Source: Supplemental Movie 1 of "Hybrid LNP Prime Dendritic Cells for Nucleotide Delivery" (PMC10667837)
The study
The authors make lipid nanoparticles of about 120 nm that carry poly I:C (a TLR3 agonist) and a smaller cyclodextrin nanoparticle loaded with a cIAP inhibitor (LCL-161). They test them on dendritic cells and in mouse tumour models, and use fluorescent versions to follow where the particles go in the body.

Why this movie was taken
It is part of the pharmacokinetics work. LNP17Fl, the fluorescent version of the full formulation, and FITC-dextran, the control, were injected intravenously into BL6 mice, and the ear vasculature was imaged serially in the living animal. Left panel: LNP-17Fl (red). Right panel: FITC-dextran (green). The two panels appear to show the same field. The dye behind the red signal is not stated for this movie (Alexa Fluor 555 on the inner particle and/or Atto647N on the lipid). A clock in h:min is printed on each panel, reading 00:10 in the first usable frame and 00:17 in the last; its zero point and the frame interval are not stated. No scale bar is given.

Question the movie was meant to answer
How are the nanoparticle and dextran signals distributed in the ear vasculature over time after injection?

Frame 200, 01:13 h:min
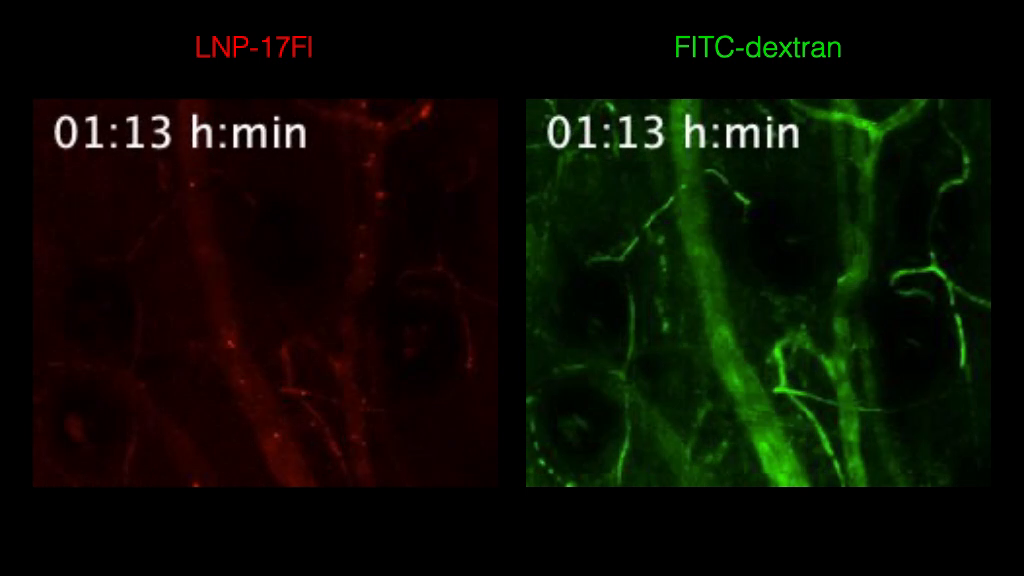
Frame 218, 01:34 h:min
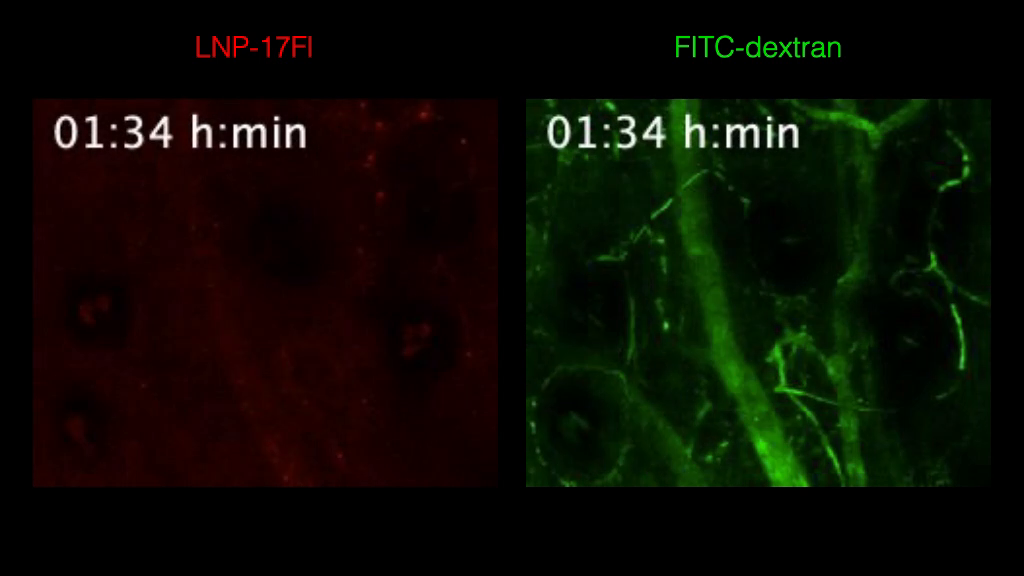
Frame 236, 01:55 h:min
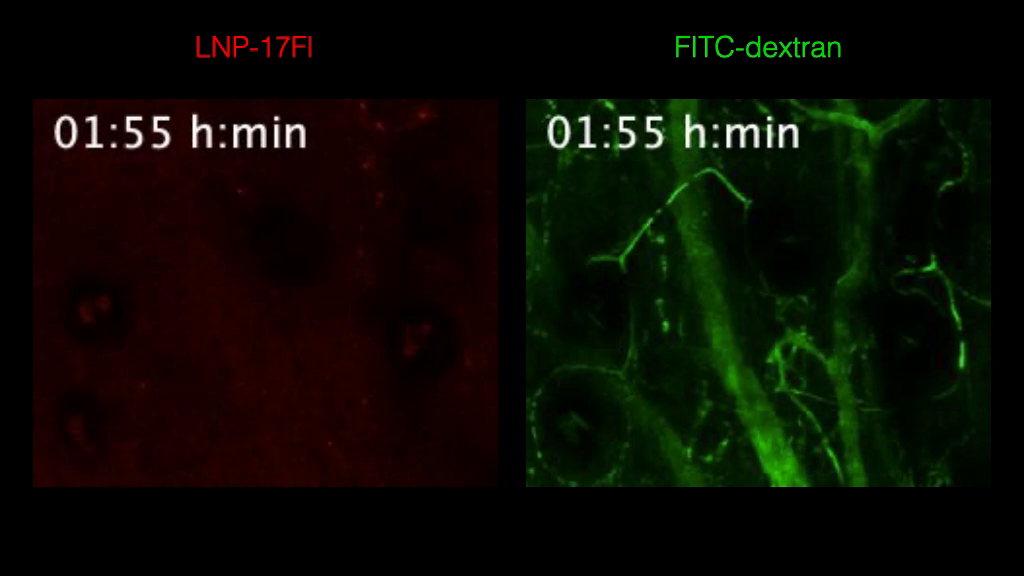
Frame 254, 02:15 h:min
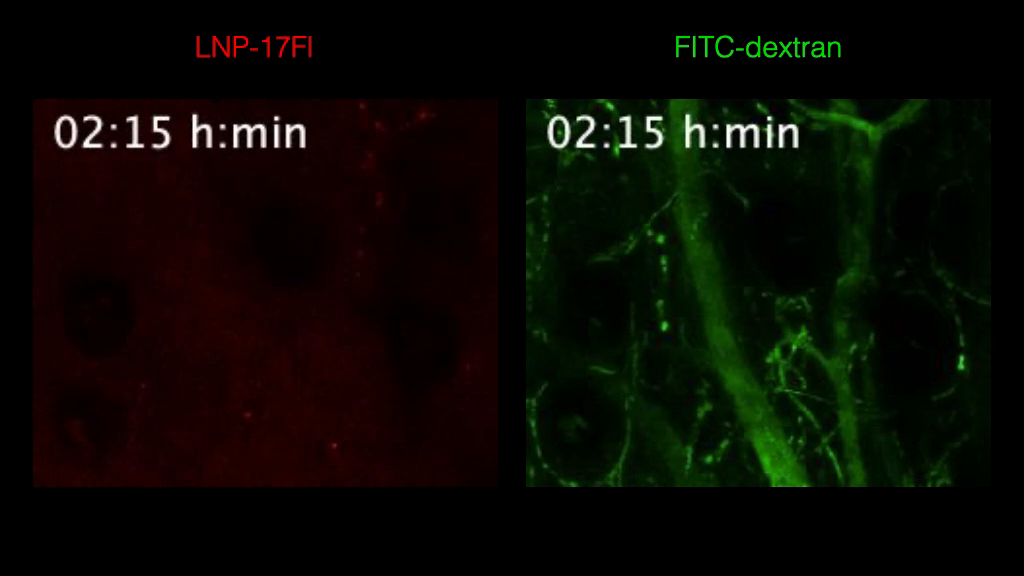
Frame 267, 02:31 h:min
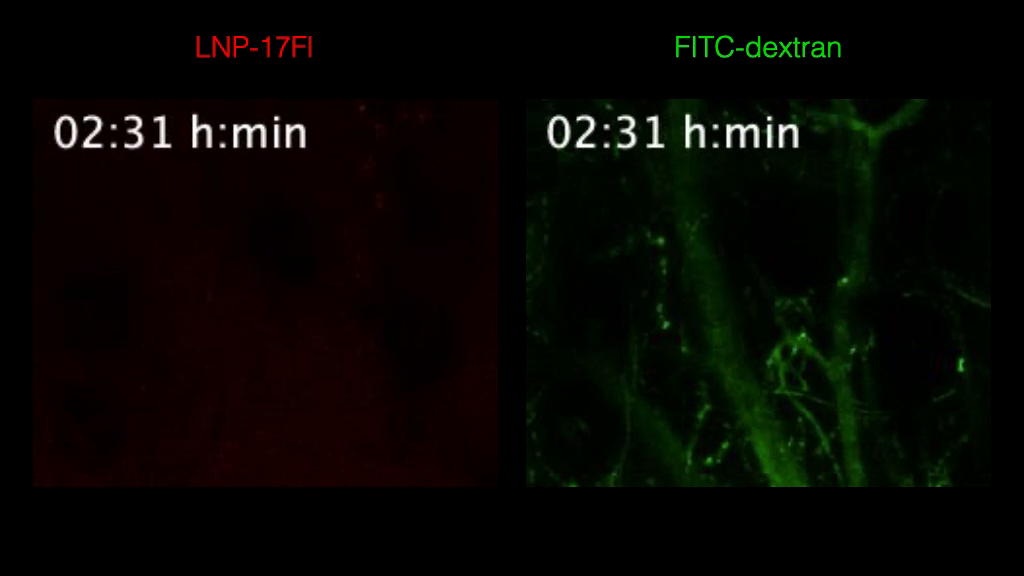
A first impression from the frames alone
LNP-17Fl specks stay at fixed sites in a probable venule long after free particles have left the plasma. Seen: LNP-bright specks become evident along the upper paired vessel and fork from about 00:55-01:00. Several recur at roughly the same places through 02:31, dimming slowly, while the trunk becomes almost indistinguishable from skin by 01:55. They are absent at 00:00-00:06, before particles arrive, and at least one has no clear dextran counterpart, so autofluorescence and uneven red-cell packing are poor explanations. Established: leukocytes adhere mainly in venules, and liposome-like particles can bind endothelium or be taken up by phagocytes. Inference: endothelium or adherent leukocytes in this vessel hold a small part of the dose. Because the cargo includes a TLR3 agonist, local vessel activation could favour retention, but the movie has no unloaded control. The fork could also trap clumps simply through its flow pattern.

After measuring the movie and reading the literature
Nanoparticle specks stay along one ear vessel
In one mouse ear, after injected lipid nanoparticles had mostly left the blood, bright specks remained for about an hour and a half at nine sites along one short stretch of paired small vessels, seven of them on the probable vein, but what holds them there is unknown.

What could not be tested comes first. This is one ear, with no cell labels, no empty particles and no second movie. The venule preference was tested and is not significant. What holds the specks is unknown.

The specks themselves are real and mostly fixed. The file is a loop played twice, and each pass was encoded differently. Nine sites lie on one upper stretch of a vessel pair; close neighbours merge them into seven places. The five strongest appear in 93-100% of 56 late images and are dark before particles arrive; the other four appear in 62-96%. Eight of nine sites in the first half of the late period recur in the second, against 4% for random points in the same vessels. A supplementary figure shows specks on the same stretch. Two results temper this: across the whole field only 10 of 18 sites recur, and dextran peaks in the pair recur at 43-64% under a common rule, against 75-88% for red.

The filling order suggests which vessel is the vein. At 00:08 one vessel held 57-64% of its later signal and the other 4-8%, above and below their crossing. Seven of nine sites touch the late-filling vessel or its fork, but by area this could be chance (p=0.20). The five strongest all do (p=0.066). Clearer is that nine of nine lie on the upper stretch and none below (p=0.001). The pattern is therefore local, not a rule for veins.

Most specks have no dextran peak, and dextran-bright spots outside the vessel mask carry almost no particle signal, 1 of 38. One speck appeared between 00:51 and 01:00, and its brightest point later shifted by 8 px. An adherent cell or clump would do this, but depth cues were drifting then, so older deposits may have come into focus.

The idea that immune-stimulating cargo drives retention is not supported. The Methods list the fluorescent particle among those without payload, while Fig. 2 and Table S1 give it the full content.

The authors publish the specks in Fig. S7B without comment and use the ear data for a blood half-life. The nearest paper opened shows wall-side particle clusters in tumours; others show spots on brain venules with targeted liposomes and stable clusters in lung. What is new is only this example in ear skin. A useful test needs more animals, endothelial and leukocyte labels, and matched loaded and empty particles.

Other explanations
1) Compression residue: blocks are obvious, and dextran peaks also recur at 43-64%. Against: main sites and onset match in two encodings and Fig. S7B shows specks on this stretch. 3% for the five strong sites; weak sites may be residue.
2) Autofluorescence: hair glows at 00:00 but the sites do not; the focal plane may differ. 7%.
3) Focus change uncovering older deposits at 00:51-01:00: several sites brighten together and depth cues drift then. Explains timing, not persistence. 40% for the timing.
4) Clumps lodged by flow: fits the fork sites and the streak at frame 183, less well the straight stretch. 20%, a mechanism within retention.
5) Perivascular macrophages: possible for wall-edge specks, but dextran-bright spots outside the mask are LNP-poor. 15%, within retention.
6) Replacement at random sites: rejected for the pair. Repeated capture at the same spots is not excluded at about 1.6 min per image.

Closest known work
Nearest: PMC10674452 (opened, passages). In mouse tumours PLGA particles form local clusters along vessel walls 20-30 min after intravenous injection, mostly just outside endothelium; DiD-liposomes form microleakages, some neutrophil-linked. Same: wall-associated nanoparticle spots. Different: tumour, particle, labelled cells.
PMC8257611 (opened, passages): transferrin-receptor-targeted liposomes are spots on brain venules and capillaries, not arterioles, at 2 h; untargeted stealth liposomes did not associate. Different: targeted, brain; my venule-arteriole contrast is not significant.
PMC11615809 (opened, passages): immobile quantum-dot clusters in lung microvessels, stable for 60 min. Different: lung, particle.
PMC7371701 (not opened, search abstract): cationic liposomes adsorb to zebrafish endothelium.
Left as new: only the example, C12-200 LNP specks on one stretch of ear vessel; no such paper was found in ten searches.

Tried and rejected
Came out against my first reading: venule over arteriole is 7 of 9, p=0.20; the onset overlaps a slow focus or background change; dextran peaks also partly recur (43-64%); only 10 of 18 first-half sites recur field-wide; 0 sites on the lower venule. Rejected for the main sites: drift, compression residue, random replacement. A first detection run picked up the printed clock and was discarded. Absolute decay is not trusted: the red panel mean drops from 46 to 30 at 00:24-00:25 while green does not, and red vessels are saturated early. No scale bar, so no true size.

